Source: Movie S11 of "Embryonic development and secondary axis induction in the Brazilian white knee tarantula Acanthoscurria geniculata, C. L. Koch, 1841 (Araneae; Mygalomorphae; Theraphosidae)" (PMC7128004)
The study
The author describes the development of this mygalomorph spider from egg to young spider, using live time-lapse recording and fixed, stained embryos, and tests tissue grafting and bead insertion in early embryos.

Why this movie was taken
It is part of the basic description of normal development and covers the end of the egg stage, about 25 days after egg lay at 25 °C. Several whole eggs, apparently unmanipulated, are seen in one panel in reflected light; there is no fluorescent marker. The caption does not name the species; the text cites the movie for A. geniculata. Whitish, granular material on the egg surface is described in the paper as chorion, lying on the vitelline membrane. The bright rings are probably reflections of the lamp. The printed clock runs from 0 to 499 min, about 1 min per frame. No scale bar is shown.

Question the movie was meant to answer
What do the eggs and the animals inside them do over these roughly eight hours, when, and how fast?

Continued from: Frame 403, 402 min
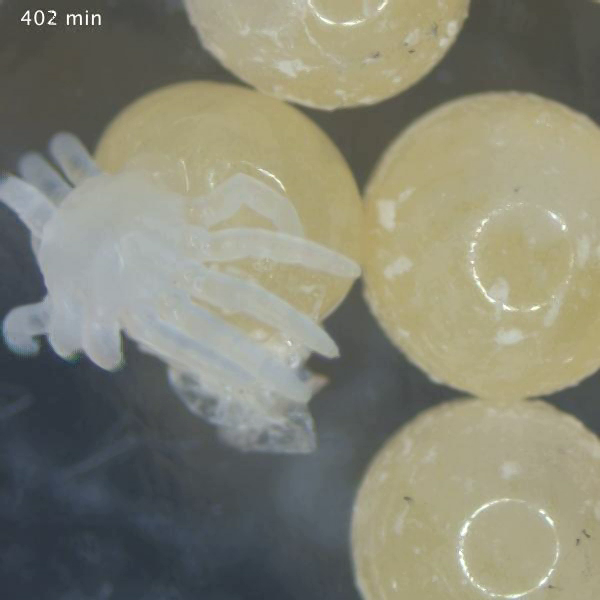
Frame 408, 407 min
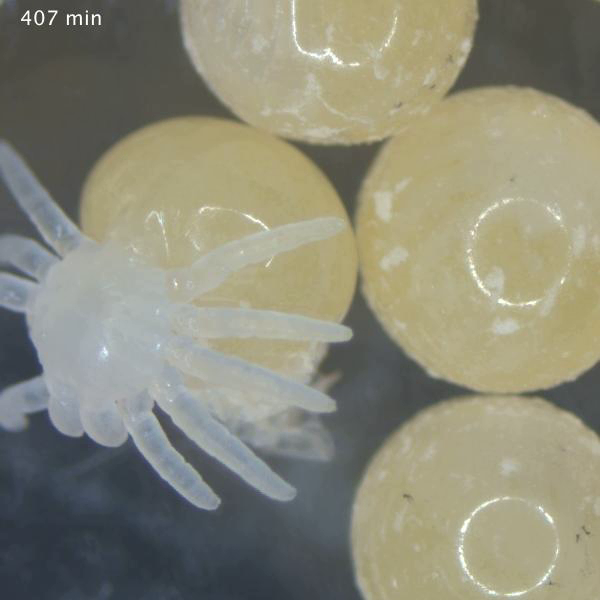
The hatchling breaks up its leg bundle by flexing and re-extending individual limbs. At 403 min the near-side pedipalp and front legs curl tightly. By 404 min the pedipalp and first leg are straight while the rearmost leg folds; a minute later the rearmost leg is straight and the leg ahead of it folds. All five near-side limbs are fanned out by 406–407 min. Haemolymph pressure probably straightens them, but it is shared across the prosoma, so folding one leg beside extended neighbours points to separate nervous control of each leg's flexor muscles.

The strokes still do not shed the shell. The whole animal shifts away from the upper egg's side, and the crumpled membrane stays at its rear, now partly hidden beneath it.

The upper egg follows and rolls, mostly from 405 min, settling against the hatchling and the upper-right egg. Its reflection turns angular again, so its membrane is still, or newly, draped over ridges, but no tear is visible in any sibling.

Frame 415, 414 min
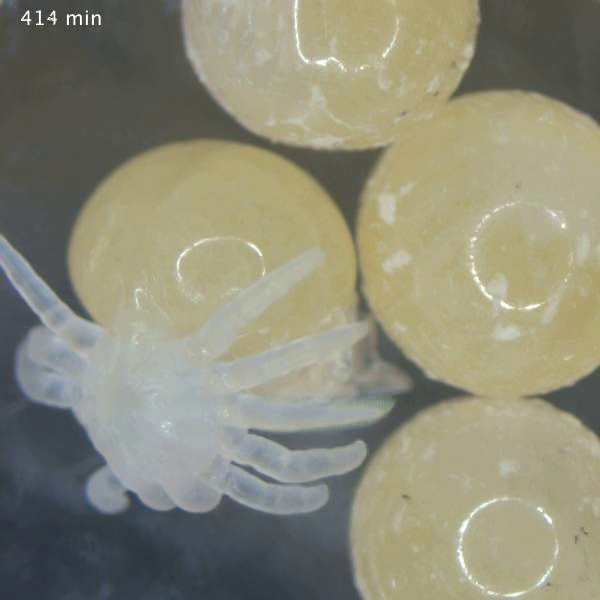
The hatchling now cycles many limbs through broad flexion and extension, and its body turns while still carrying the shell. From the open fan, the near-side front limbs fold tightly by 408 min. At 409 min the rearmost leg bends as the front ones straighten, and all are fanned again by 410 min. A second round follows: by 412 min most near-side limbs are folded, and by 414 min they have straightened while two far-side legs curl. One-minute sampling may miss faster strokes.

The opisthosoma's reflection is broken when the limbs are fanned at 407 and 410 min and rounder at 409 min. Haemolymph pushed forward could briefly dimple the rear, but the reflection is also smooth at 414 min with the near-side legs extended, and body rotation would alter it too.

The prosoma swings counterclockwise around the opisthosoma by roughly 30°, mostly after 410 min. The crumpled membrane turns about as far, so the shell remains attached and little new stripping is evident. The siblings stay closed.

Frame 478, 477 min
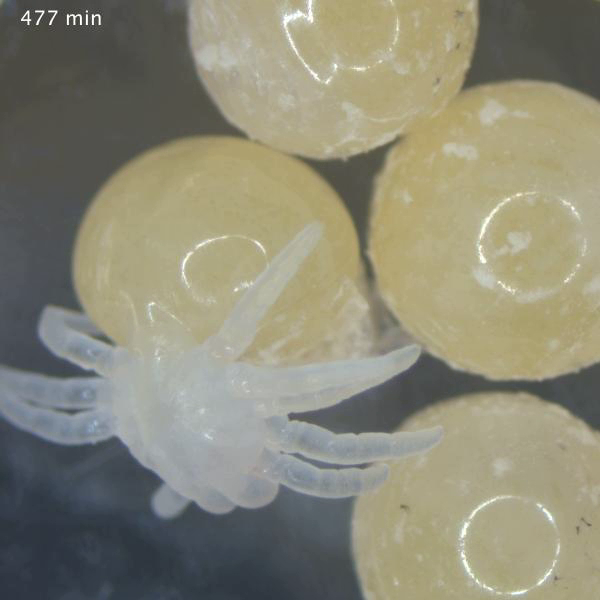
The hatchling keeps cycling its limbs but has largely stopped swinging its body, and the shell still clings to its rear. At 424 min several near-side limbs are folded while three far-side legs are straight; by 435 min most limbs on both sides are bent. Far-side legs are straight again at 456 min beside mostly folded near-side limbs, and by 477 min limbs on both sides are largely extended. This lack of a fixed left-right pattern supports separate flexor control against shared haemolymph pressure. The strokes could help free the shell or exercise newly released joints, but the samples are too sparse to time a rhythm.

The upper egg turns slightly, and its angular reflection gains a sharper notch by 477 min, suggesting changing ridges beneath its membrane. The upper-right egg rolls mostly after 435 min, yet its reflection stays circular, so its membrane is still taut and evenly curved and the animal inside is not visibly pressing on it. Movement inside either egg or contact with its neighbours could explain the turns. No sibling visibly tears.

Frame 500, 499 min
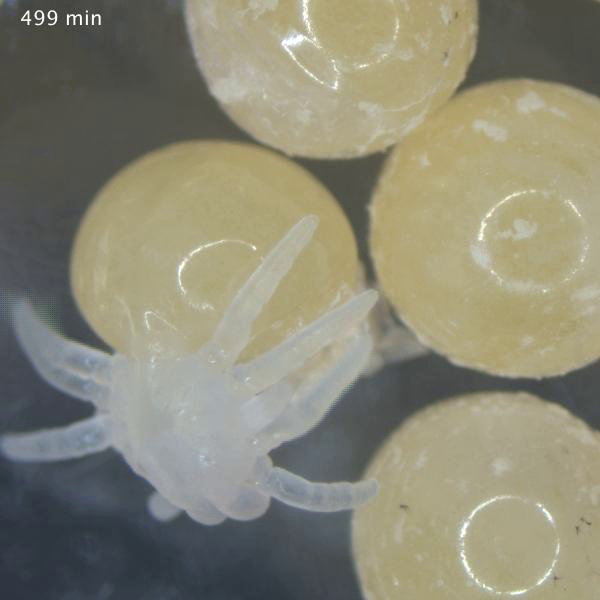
The hatchling keeps cycling its limbs in place, and after more than three hours out it still hasn't cast its shell. At 481 min the near-side front limbs are folded while three far-side legs are straight. Most near-side legs are extended at 488 to 492 min, several fold again at 495 min, and by 499 min two rear ones lie back along the crumpled membrane. The far-side pedipalp also bends and changes reach. The opisthosoma barely moves, so flexor muscles working against haemolymph pressure are moving limbs more than body, and without visibly loosening the shell.

The upper egg turns counterclockwise by about 10 to 15° and its reflection breaks into a sharper wedge, probably as ridges shift over moving limbs. The upper-right egg turns the opposite way, as contact could cause, and its reflection stays nearly round.

The movie ends with one animal out and three eggs visibly untorn: these siblings do not hatch together.

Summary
A tarantula postembryo hatches by working from inside against the vitelline membrane, probably using muscles and haemolymph pressure on a membrane that may also be weakened. In the lower-left egg, the animal turns inside its fixed shell before opening it: pigmented marks travel about 120° around the egg's centre between 0 and 189 min, rest for more than an hour, then move a further 50° or so by 301 min, reaching the side that opens. The membrane loses its spherical curvature from about 205 min and creases from 258 min. The outline holds through 306 min; at 307–308 min the front end bulges out. Jointed appendages hang free by 310–314 min, and by 318 min the prosoma and several legs are out. The shell then slips back, leaving most of the yolk-filled opisthosoma bare by about 326–333 min. Until 499 min the hatchling repeatedly flexes and extends its translucent limbs, with body swings mostly before about 415 min, but the crumpled shell stays attached. The upper egg deforms from about 140–145 min, and its animal also shifts inside the shell, without opening. The other two main siblings stay essentially round, though they shift and roll.

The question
The movie answers this clearly for one animal and partly for the group. One postembryo hatches front first: about 100 min of membrane deformation, a breakout within roughly two minutes, legs free within ten more, and most of the shell stripped about 20–25 min after breakout. Frames at 0, 243 and 318 min show the closed, deformed and opened stages; 372 and 499 min show the shell still clinging. Siblings are not synchronous, since three remain visibly untorn at 499 min. The movie does not show where the first tear forms, whether egg teeth or enzymes make it, or when the shell is finally shed. One hatching cannot give typical timing.

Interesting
1. The animal turns inside its shell for hours, pauses, and turns again until about five minutes before breakout, bringing a pigmented mark to the side that then opens. The mark could be an egg tooth or a darkened cheliceral tip, so the turn might position the opening tool, or it might only show that the animal has come loose from the membrane. I am confident of the turn and where it ends, unsure of its purpose. Tracking egg teeth against chorion flakes in many eggs would show whether they always stop where the shell opens.

2. The upper egg deforms about an hour before its neighbour, and its animal also moves inside, yet it is still closed almost six hours after deformation began. Deformation may therefore be necessary but not sufficient, with membrane weakening or tear position setting the time. The order is clear, the cause a guess. Longer recordings, with local membrane nicks or stiffness measurements, could test it.

3. The hatchling flexes limbs separately for three hours without casting its shell. This could be shedding effort or early motor activity; house-spider postembryos, mostly immobile just after hatching, also twitch their legs (PMC11224297). Separate flexion is well supported, its function is not. Removing the shell with forceps and filming several frames per second would show whether the strokes stop.

